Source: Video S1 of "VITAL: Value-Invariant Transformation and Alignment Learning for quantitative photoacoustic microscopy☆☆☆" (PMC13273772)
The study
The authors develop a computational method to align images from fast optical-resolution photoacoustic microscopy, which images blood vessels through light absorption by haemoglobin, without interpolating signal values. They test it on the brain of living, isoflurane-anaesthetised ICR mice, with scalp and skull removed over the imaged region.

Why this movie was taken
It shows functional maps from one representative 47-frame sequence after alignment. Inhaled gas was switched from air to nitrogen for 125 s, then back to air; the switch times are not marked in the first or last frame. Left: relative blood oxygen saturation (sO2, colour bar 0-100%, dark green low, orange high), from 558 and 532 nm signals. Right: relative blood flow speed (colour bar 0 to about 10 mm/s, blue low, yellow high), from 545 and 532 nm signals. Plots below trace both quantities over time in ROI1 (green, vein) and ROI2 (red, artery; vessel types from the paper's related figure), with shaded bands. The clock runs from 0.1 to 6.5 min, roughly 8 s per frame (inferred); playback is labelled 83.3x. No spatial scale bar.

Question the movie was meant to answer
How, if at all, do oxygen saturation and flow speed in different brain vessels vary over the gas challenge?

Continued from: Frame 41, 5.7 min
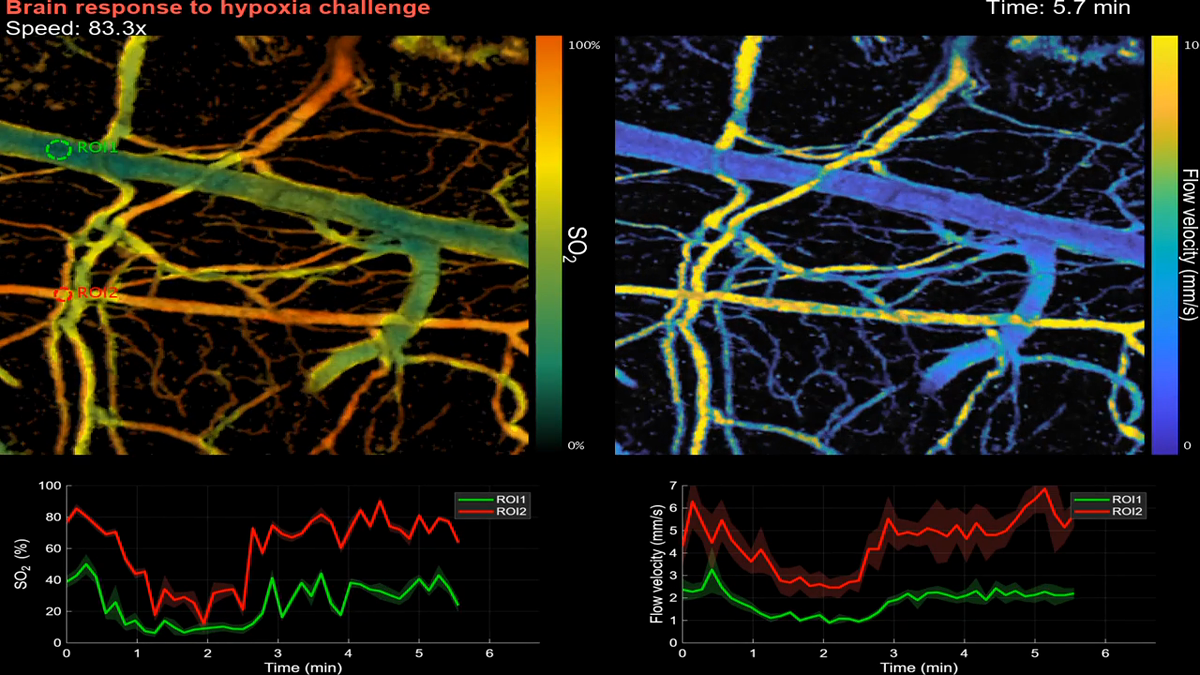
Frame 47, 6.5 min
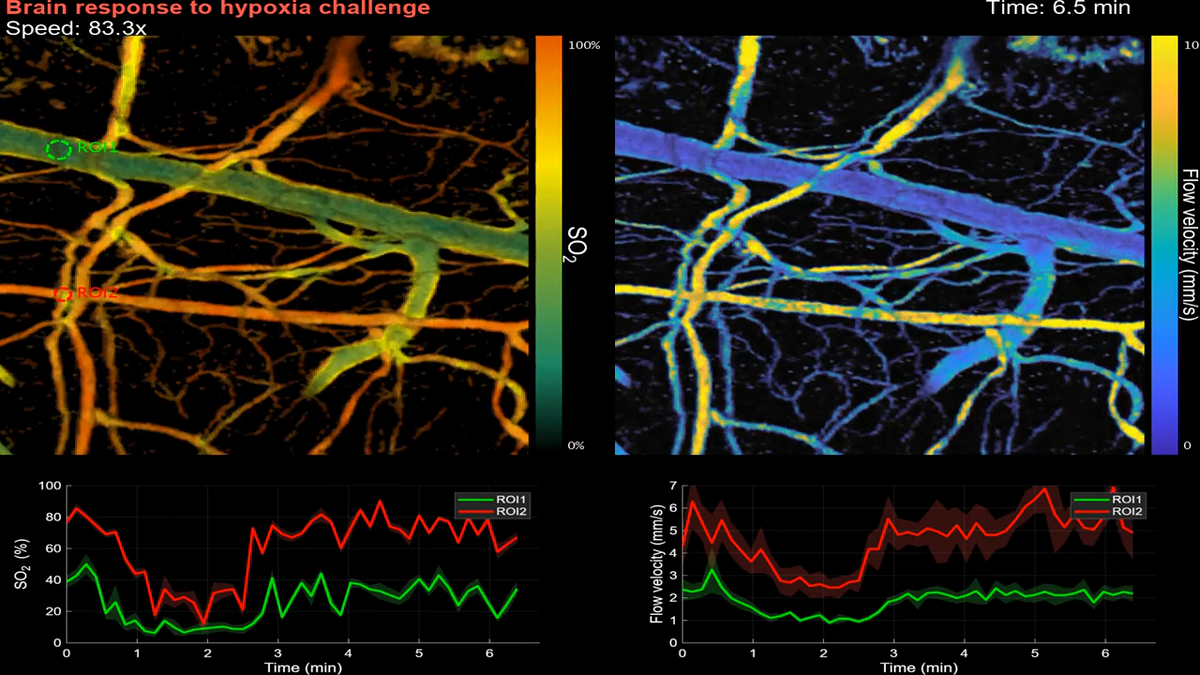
The cortex ends in a stable, recovered state. ROI1 venous speed holds mostly at 2–2.3 mm/s, near its starting value. ROI2 arterial speed briefly reaches about 7 mm/s, then returns to 4.9, and because venous drainage does not follow, this again gives no support for hyperaemia.

Saturation still swings locally, with ROI2 falling from about 78% to 58% and ending near 67%, and ROI1 dropping from 36% to 16% and ending near 34%. Just before that drop, a different patch darkens where the diagonal artery crosses the vein, and the stretch of long artery level with it dims too, while both arteries stay better oxygenated on either side. Artery and vein dip together with no delay for passage through capillaries, so these wandering dips are almost certainly measurement variation. Taken across the whole network rather than at the two ROIs, arteries and vein end close to their starting saturation, so oxygenation has probably recovered fully.

Overall, hypoxia desaturated arteries and veins and roughly halved flow speed in both. Arterial oxygen then recovered abruptly, while venous oxygen and speed returned more gradually. The wide vein and larger surface arteries kept their widths to within a few percent, so the shared slowing still suggests that depressed cardiac output or pressure, perhaps worsened by isoflurane, outweighed any cerebral vasodilation, but neither was measured.

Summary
Pial arteries supply oxygen-rich blood to the cortex, whose capillaries release oxygen before blood reaches the veins. At 0.1 min the arteries were well oxygenated and fast, while the draining vein was poorly oxygenated and slow. From about 0.7 min arteries and vein lost oxygen together and slowed, most likely as nitrogen reached the lungs. By 1.4–2.5 min ROI2 saturation had fallen from about 80% to mostly 20–35%, ROI1 from 40–50% to 6–14%, and speed had roughly halved throughout. Surface vessel widths changed little, so weak cardiac output or low pressure probably outweighed any dilation, but neither was measured. Between 2.6 and 2.8 min arterial saturation jumped from 21% to 72%, consistent with air returning. Arterial speed rose with it, reaching baseline by about 3.1 min; venous oxygen and speed followed more gradually, with speed near baseline by about 3.3–3.5 min. Thereafter flow stayed largely stable, apart from brief ROI2 peaks near 7 mm/s, while saturation kept fluctuating locally. Those dips crossed arteries and veins together without delay, so they are probably measurement variation.

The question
The movie answers this largely. It clearly shows that both quantities fall and recover in both vessels: compare 0.1, 1.4, 3.2 and 6.5 min. The artery loses more saturation points, the vein approaches zero, and speed halves in both; arterial recovery is abrupt and venous recovery slower. ROI2 and ROI1 end at about 67% and 34%, below their starting values, but across the whole network arteries and vein end close to where they began. The network-wide drop and rise are about 2.0 min apart, matching the 125 s challenge, though the switch times are unmarked. The losses, about 65% in the artery and 80% in the vein, resemble those in mice given 3% oxygen for 2 min, where vessels enlarged (PMC9110749); no clear enlargement appears here. Maps are relative, this is one animal without a repeat or sham run, and speed is not volume flow, so cause and generality remain open.

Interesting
First, arterial speed recovers before venous speed. At 2.8 min the arteries have regained about half of their lost speed, the vein less than a tenth; the vein catches up over the next four samples. In vessels of fixed width both should rise almost together. Blood may first refill a compliant, emptied microcirculation, or the speed estimate may be biased by saturation, although later saturation swings hardly shift speed in most vessels. Confidence is moderate for the order, low for the cause. Repeated challenges with an independent flow measure and arterial pressure would test it.

Second, around 2 min the artery-vein gap and venous speed are each about half of baseline, and the vein's width is unchanged within a few percent, suggesting oxygen consumption fell to perhaps a quarter. Confidence is moderate for a fall, low for its size. Calibrated saturation, volume flow and simultaneous electrical recording could show whether neurons fell silent.

Third, at 3.2–3.3 min the wide tributary carries clearly more oxygen than the main vein. It already led at 0.1 min, so its territory may always extract less, and the brief excess could mean it reperfused sooner. Confidence is low, because later swings are of similar size. Repeated challenges with tracer transit timing would show whether this order is reproducible.

